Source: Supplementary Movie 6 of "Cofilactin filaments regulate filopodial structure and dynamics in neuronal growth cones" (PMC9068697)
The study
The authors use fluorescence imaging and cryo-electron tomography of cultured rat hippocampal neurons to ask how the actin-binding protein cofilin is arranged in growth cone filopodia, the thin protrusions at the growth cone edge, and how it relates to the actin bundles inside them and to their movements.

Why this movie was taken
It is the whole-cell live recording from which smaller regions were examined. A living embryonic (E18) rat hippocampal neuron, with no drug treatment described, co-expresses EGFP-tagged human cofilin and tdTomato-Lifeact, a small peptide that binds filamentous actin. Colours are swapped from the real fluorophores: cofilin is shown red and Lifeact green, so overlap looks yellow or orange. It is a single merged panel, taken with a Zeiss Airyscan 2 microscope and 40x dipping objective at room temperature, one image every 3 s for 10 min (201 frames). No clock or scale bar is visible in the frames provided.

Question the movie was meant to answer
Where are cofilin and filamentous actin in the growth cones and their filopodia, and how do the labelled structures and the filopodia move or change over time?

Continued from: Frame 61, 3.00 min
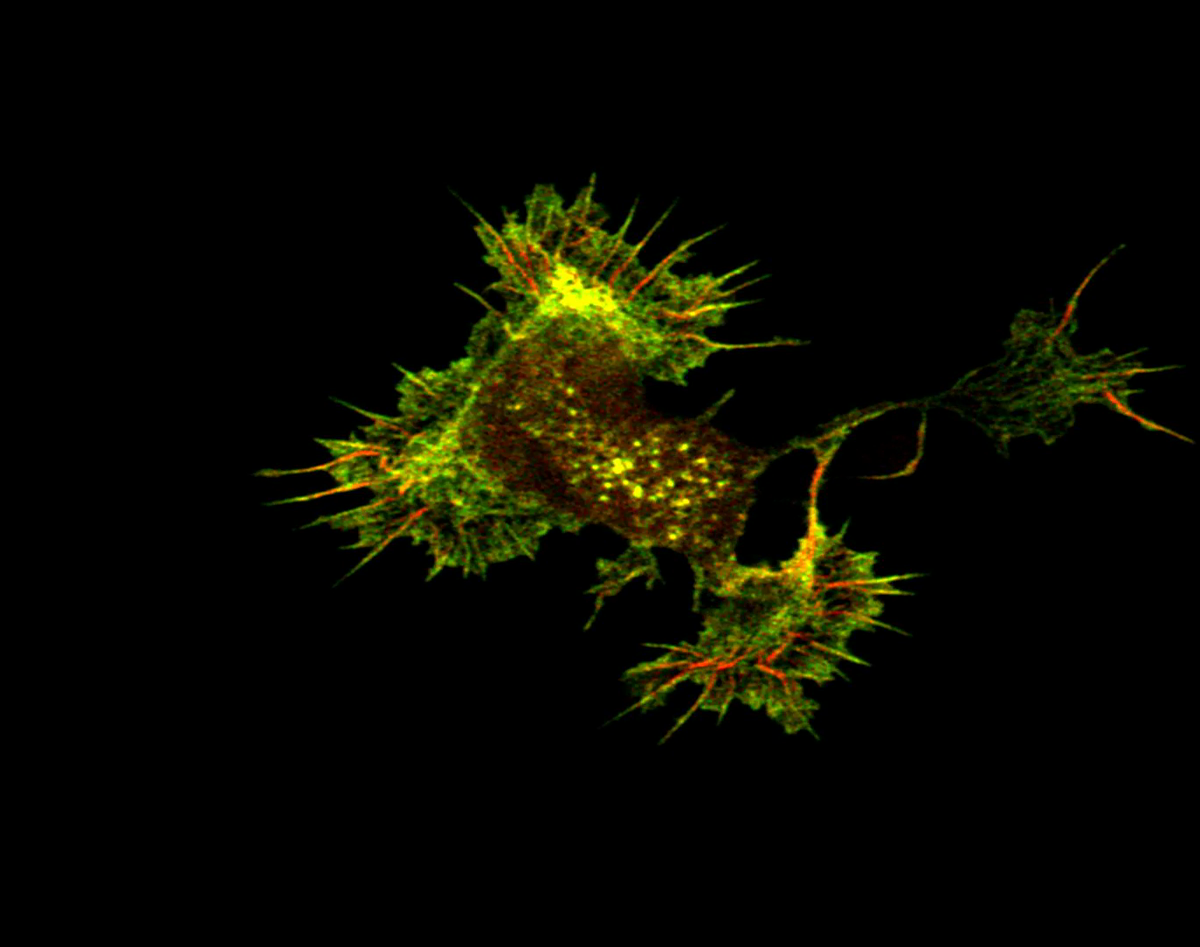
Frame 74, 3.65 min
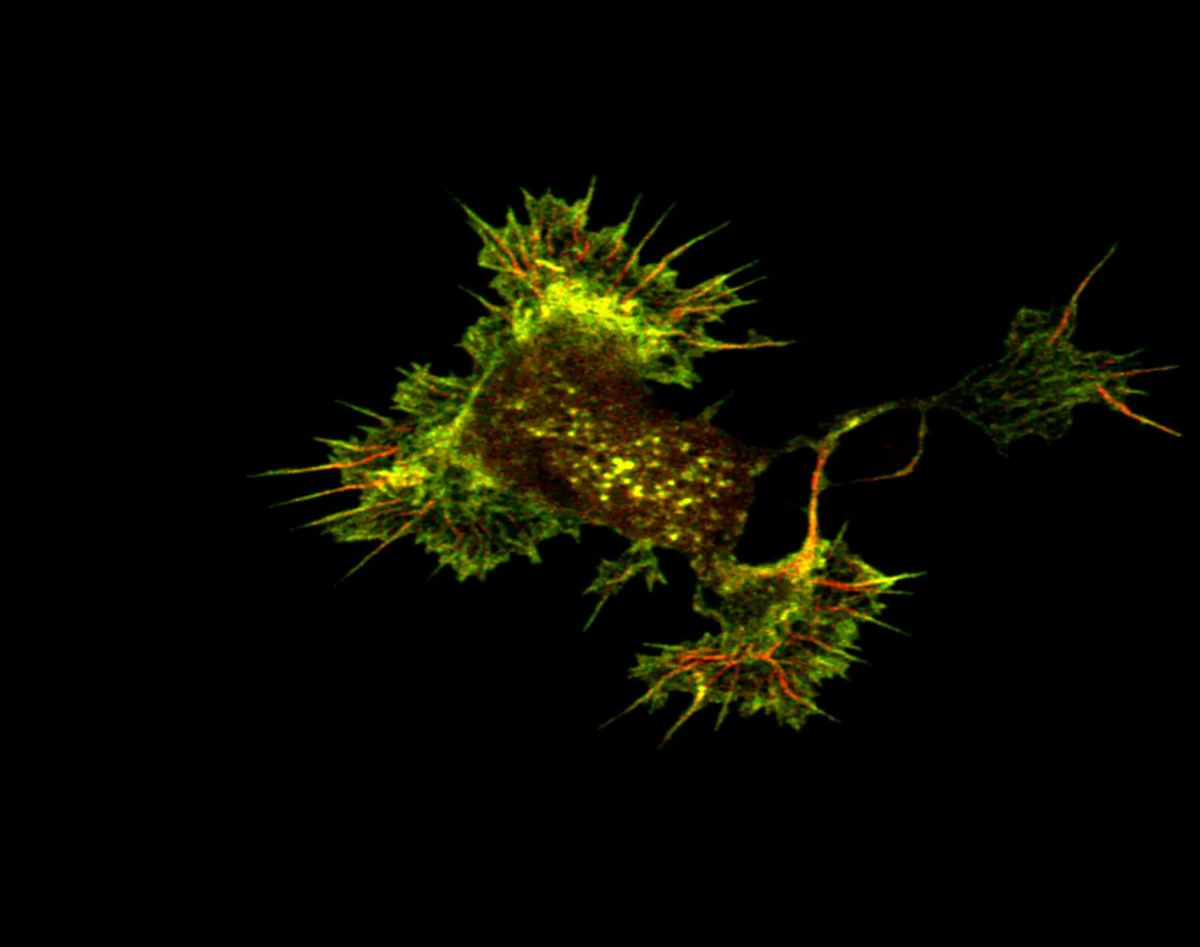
The side cone's broken filopodium survives without its original root. The inner end of its freed, cofilin-rich shaft swings into line and lies deeper in the cone, the shaft straightens and its tip keeps its reach, while the stranded limb shrinks and is gone by about 3.50 min. Release from the folded root probably relaxed the shaft, and the isolated limb, which is still decorated at first, may have been disassembled or carried into the base. Decoration thus does not always preserve a bundle: the same stretch yielded one lasting piece and one lost piece.

Contractile actin redistributes. The upper cone's pointed basal mass spreads along the soma margin from about 3.30 min and leaves a short, dense bar among the filopodial roots, while the soma-edge cable sharpens again by 3.45 min and patches rich in both reporters reform at the side cone's roots. Local disassembly alternating with renewed myosin pulling probably explains this.

In the lower cone, separate cofilin-rich bundles draw together into a branched-looking array, and one becomes a longer, curved decorated stretch toward the edge, through cooperative binding along ageing filaments or alignment by flow. One left filopodium gains a swelling rich in both reporters near the veil edge, and on the outer flank neighbouring filopodia converge into a dense, Lifeact-rich junction, likely by sideways zippering.

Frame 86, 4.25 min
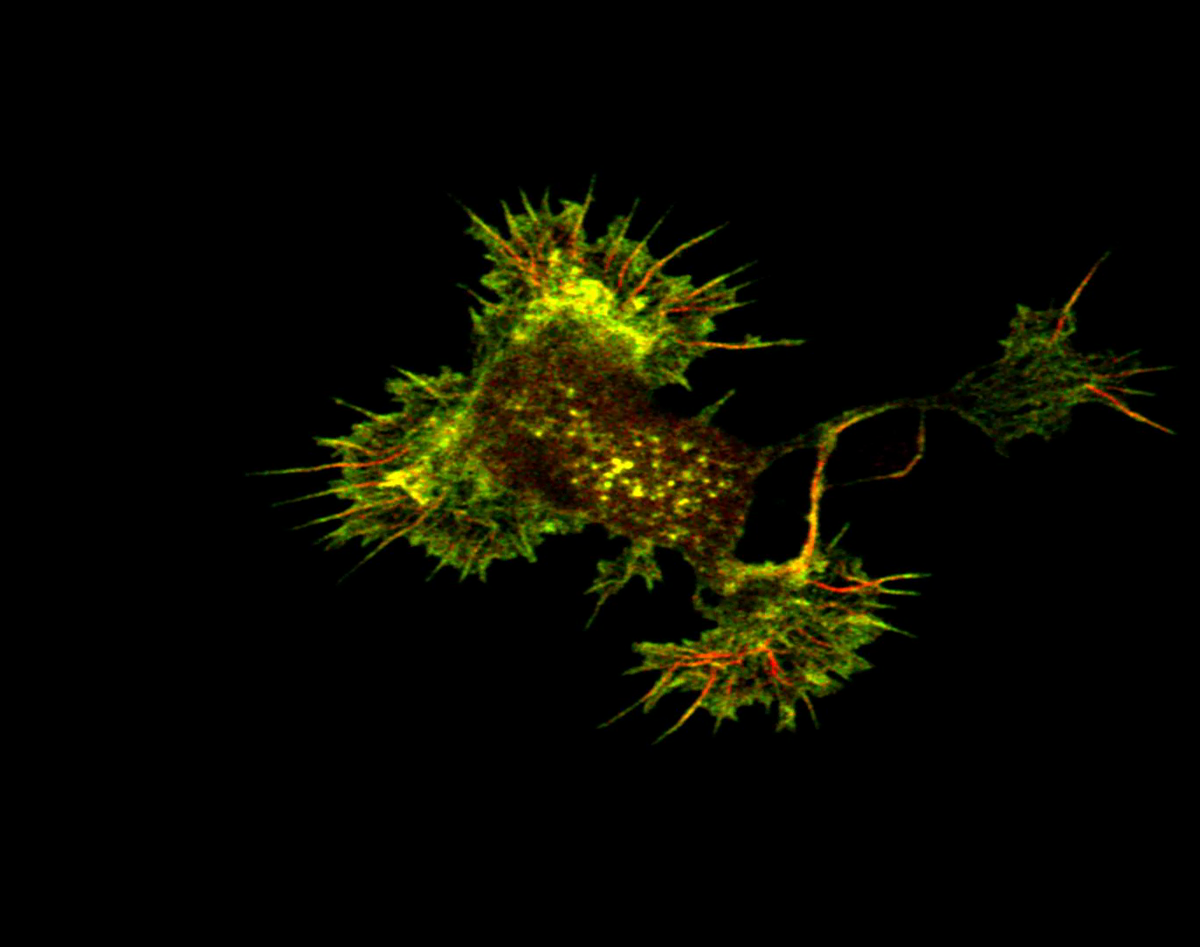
Contractile actin is being gathered into the cone bases while the cable along the soma edge slackens. In the upper cone, the short dense bar shortens and merges with the basal mass by about 3.95 min, and the mass then thickens into a curled, lobed ridge with a projection among the filopodial roots. Rearward flow and myosin pulling probably deliver this actin, although local assembly could add to it. The soma-edge cable blurs from about 4.05 min, while the side cone's root patches condense into a compact node.

The upper cone's veil recedes along its lower left flank, probably where retrograde flow outpaces assembly. A curled cofilin-rich segment near the front of this cone straightens, and its lowest right-hand filopodium loses its kink and extends slightly with its cofilin-rich shaft intact.

In the lower cone, the recently lengthened cofilin-rich stretch shortens again, so that extension was transient; severing, dilution or movement out of focus could explain it. The zippered flank junction loosens into separate tips.

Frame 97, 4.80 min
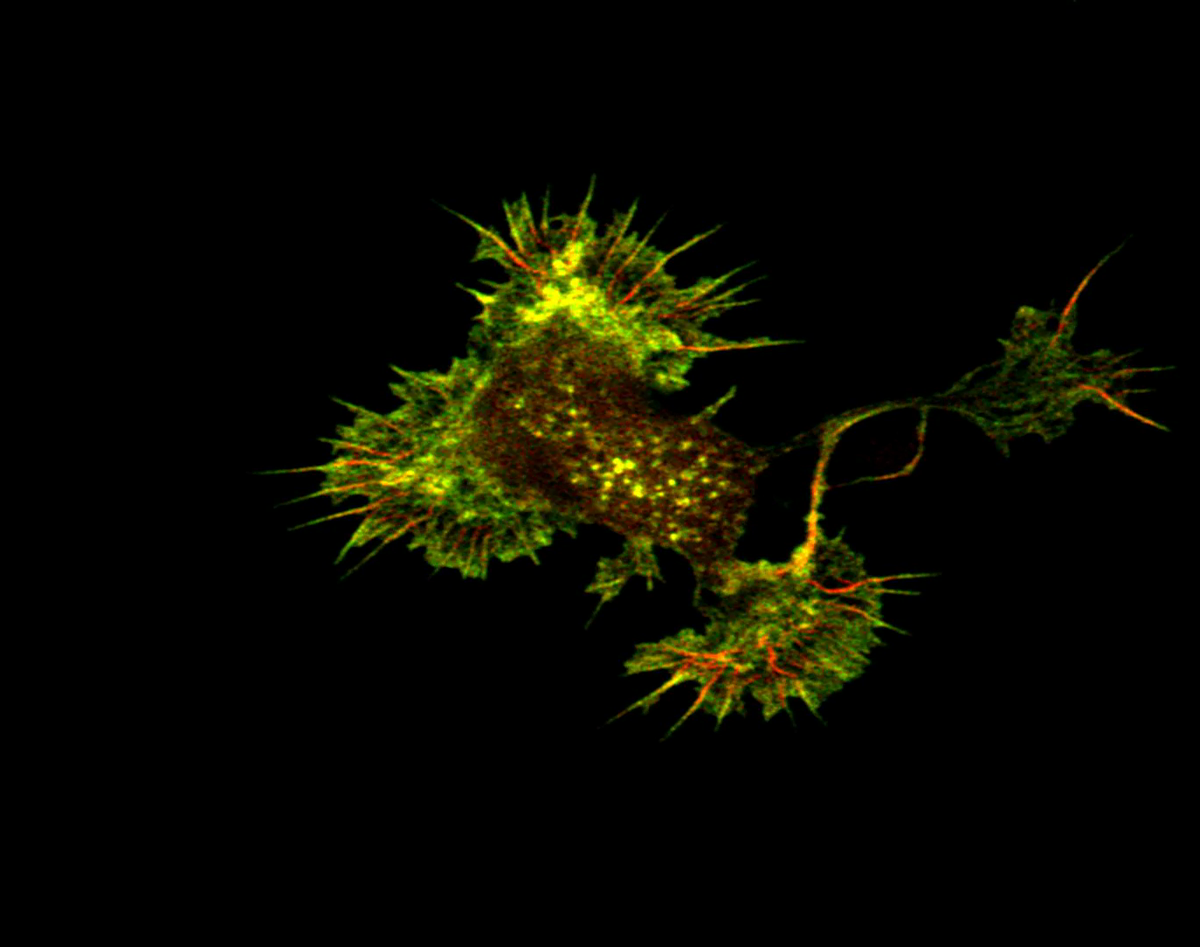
The cone bases are trading contractile actin in opposite directions. In the side cone, the compact root node breaks up from about 4.45 min into scattered patches and fine mesh, and the soma-edge cable fades further. In the upper cone, the thick ridge loses its arm along the right soma margin while actin and cofilin gather centrally. From about 4.60 min its projection opens into a small loop among the filopodial roots, perhaps converging bundles buckled by flow and myosin pulling. This cone's lower right veil rounds into a dense, curled lobe, probably ruffling or folding back, so thickness may add to its signal.

The distal cone's upper filopodium lengthens and curves outward, mostly by 4.45 min, with its cofilin-rich shaft intact. This again fits growth beyond a decorated bundle. In the lower cone, the branched cofilin-rich array splits into shorter, wavy segments while the outer right veil advances. Compression, local severing or focus shifts could explain the segmentation; the movie cannot separate them.

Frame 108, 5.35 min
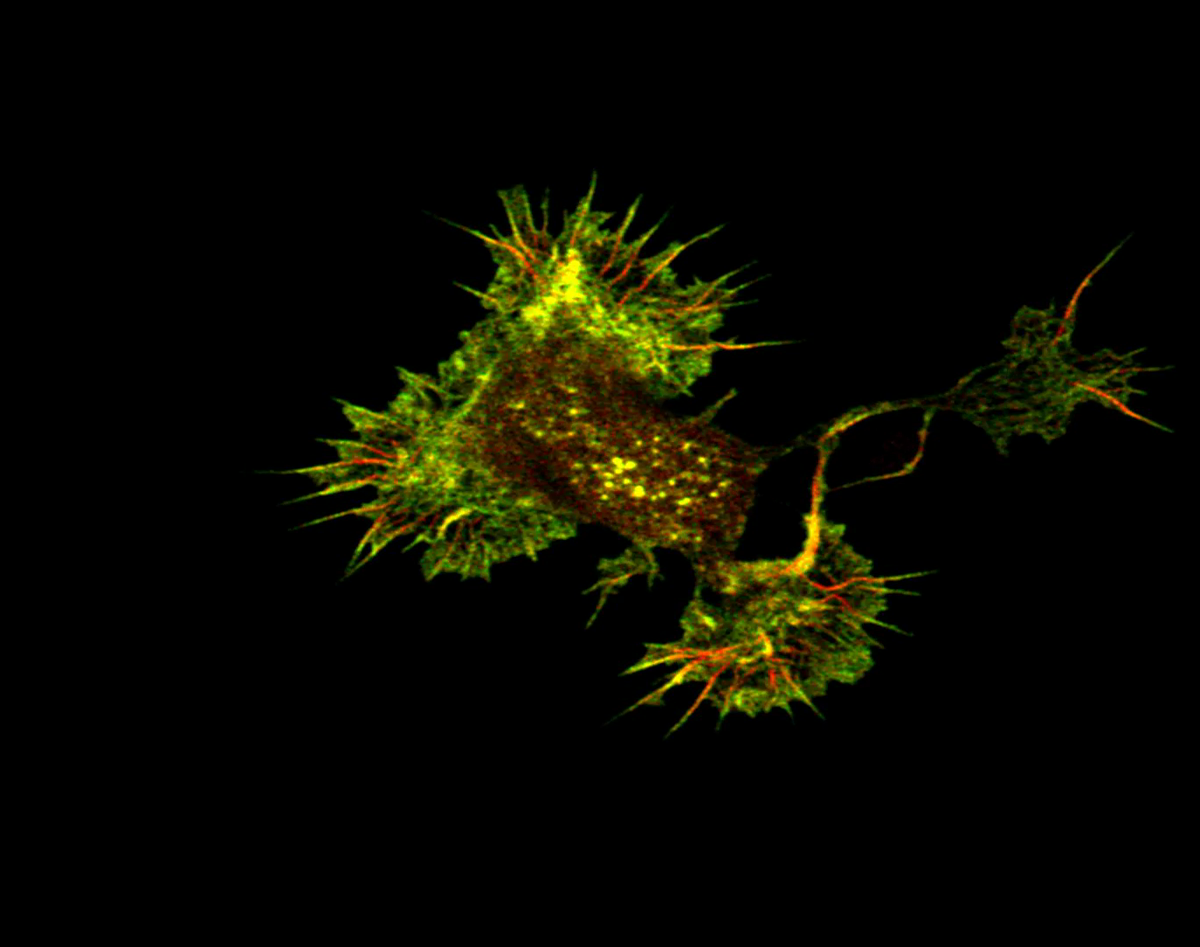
Contractile actin is being rebuilt in new places while older gatherings relax. In the side cone, a short, curved bar rich in both reporters appears by 5.00 min across the roots of its lower cofilin-rich bundles, then persists and lengthens. Local assembly, or buckled bundles gathered by flow and myosin pulling, could produce it. The cone's upper root patches keep dispersing, while the soma-edge cable sharpens again from about 5.10 min.

In the upper cone, the long left filopodium starts to arch: nearly straight at 4.80 min, it is clearly bowed by 5.10 inside its cofilin-rich stretch as the outer shaft swings outward, as if the root and the outer shaft were being moved separately. The small loop closes as the basal mass narrows into a peak. This cone's dense right-hand lobe curls into a ring near 5.00 min, then opens into a flatter, fibrous veil, which supports transient ruffling. The veil between the upper and side cones spreads outward, probably by branched assembly.

In the lower cone, a wavy, cofilin-dominated central segment gains relative Lifeact signal and becomes hooked. Loss of cofilin, added actin or overlapping bundles could explain this. The veil also re-expands toward the soma, whereas the distal cone changes little.

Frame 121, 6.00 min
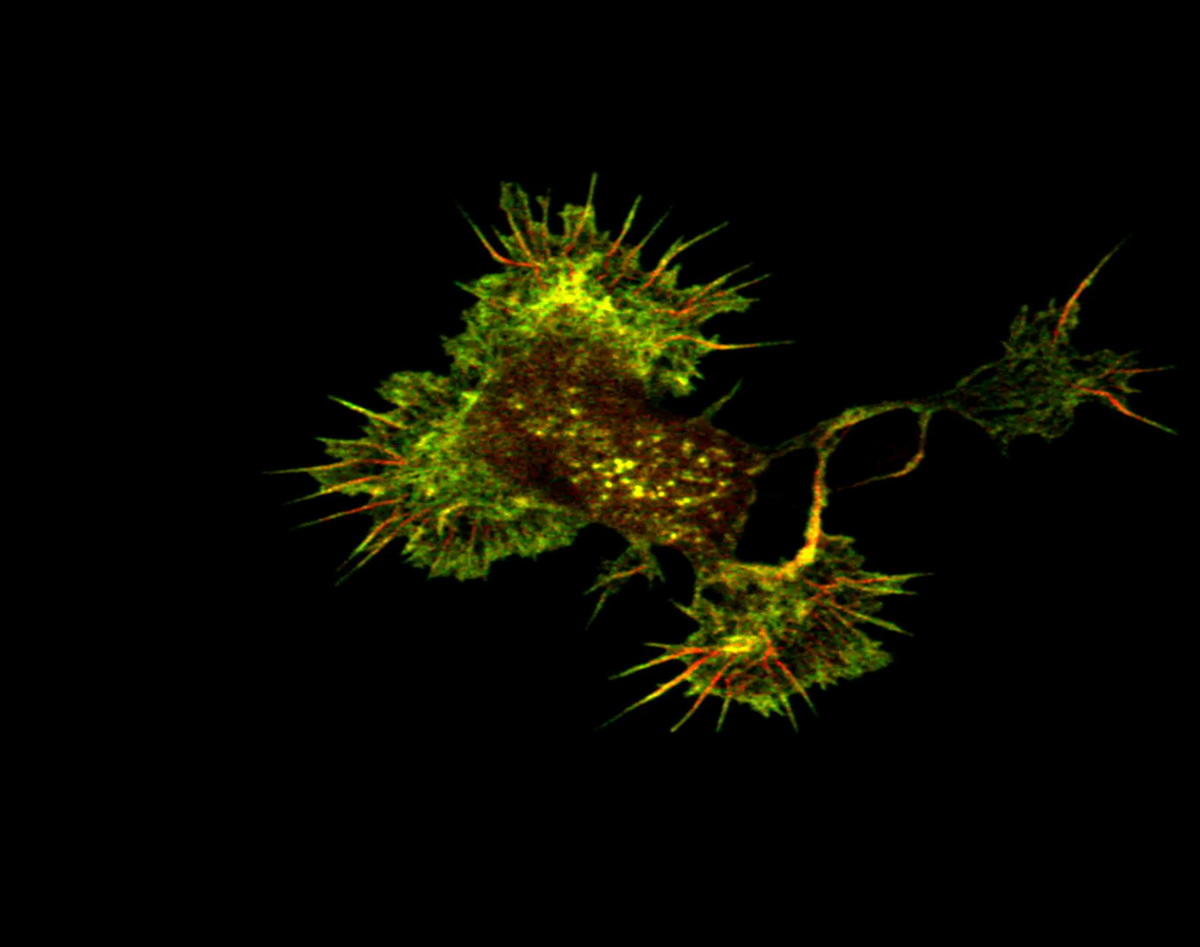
The upper cone shows a bend travelling along a decorated bundle. Its long left filopodium, already bowed at the start, becomes S-shaped: an elbow forms where the shaft leaves the veil while an inner bend moves rootward from about 5.40 to 6.00 min and flattens out near the base. The outer shaft swings toward the cone's front. Both bends lie within or at the edge of the cofilin-rich stretch, which stays continuous throughout, so this bundle deforms like a wave without breaking. Rearward flow carrying the bent root, with myosin pulling, probably drives it; cofilin could make the bundle compliant, but decoration came before the bend. Just below, the veil advances around a shorter filopodium, probably by branched assembly.

Basal actin keeps cycling. The side cone's curved bar narrows from about 5.55 min and bends into a hook, still rich in both reporters at 6.00 min. The upper cone's peak sends out a projection, then spreads and weakens by 6.00 min. In the lower cone, the central hooked segment gives way to a compact, looped node rich in both reporters beside converging cofilin-rich roots, favouring bundle gathering over simple cofilin loss. That cone's outer right veil advances, whereas the distal cone's upper veil draws back into spikes, as if local assembly has slowed.

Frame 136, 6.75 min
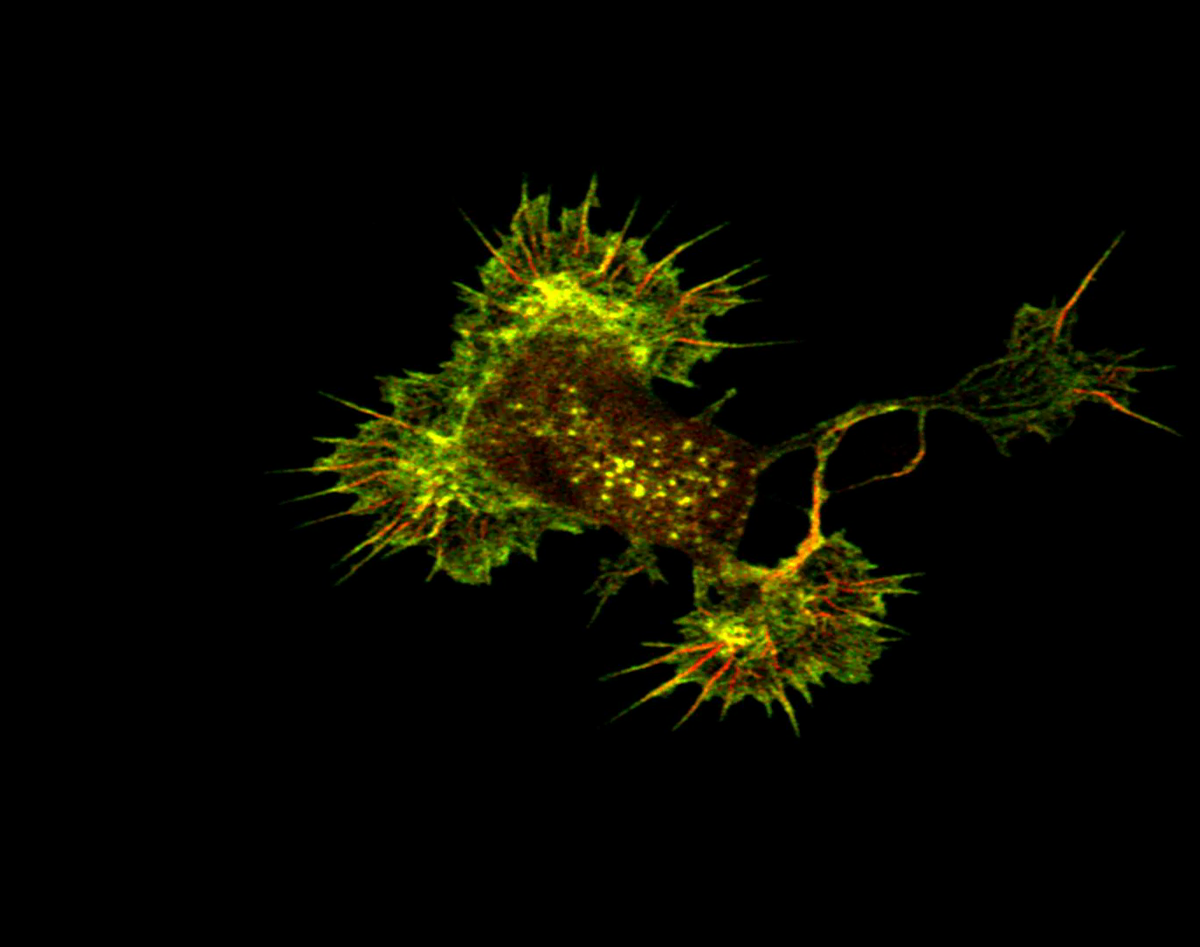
The upper cone's bent left filopodium recovers without breaking. Its elbow opens steadily from about 6.10 min, and by 6.75 min the shaft runs nearly straight to its root, still cofilin-rich. A kink inside a decorated stretch can therefore be fully reversible, in contrast to the side cone's broken bundle, which had folded far more tightly. Easing or redirected pull at the root probably releases it.

Contractile actin is also regathering. The upper cone's basal mass condenses into a dense peak near the filopodial roots, while a separate focus at its right margin brightens, then weakens by 6.75 min. The side cone's hook lasts until about 6.25 min, then gives way to dense streaks, rich in both reporters, along converging roots, while a node forms on the sharpened soma-edge cable. Myosin pulling probably contributes; this cone's veil thins and recedes beside the soma, where inward flow may outpace assembly.

The lower cone's looped node first condenses into a dense, star-shaped mass by about 6.60 min, then starts to loosen by 6.75 beside strongly cofilin-rich roots, so gathering precedes its dispersal. The distal cone's upper veil refills between its spikes, suggesting renewed assembly.

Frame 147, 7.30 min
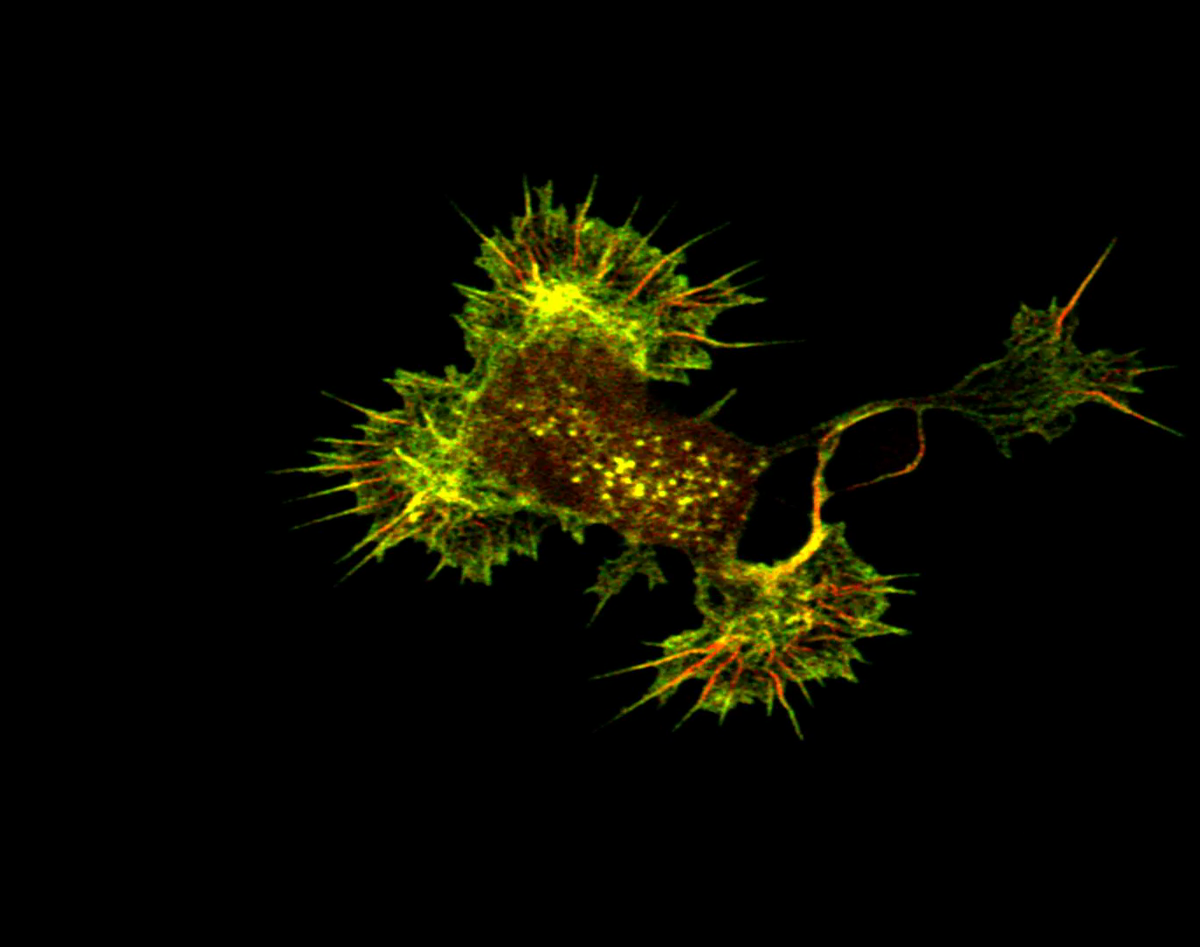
The cone bases beside the soma are gathering contractile actin into star-shaped foci. The upper cone's basal mass compacts quickly by 7.00 min, then stays intense and sends short arms toward filopodial roots by 7.30 min. The side cone's streaks likewise draw into a radiating root focus, while the node on the soma-edge cable loosens into separate fibres. Myosin pulling on converging bundles is the likely cause, although saturation hides how cofilin and Lifeact are arranged within the foci. The veil between these two cones pulls back toward the soma, as expected where rearward flow outpaces assembly.

The lower cone does the reverse: its dense root patches thin by about 7.00 min, leaving long, curved cofilin-rich bundles fanning from the base. Cofilin decoration therefore outlasts the dense network around it. This cone's outer right veil also withdraws, exposing filopodial shafts. The upper cone's recovered left filopodium extends slightly with its decorated root intact, so its earlier kink did no lasting damage. The distal cone changes little.

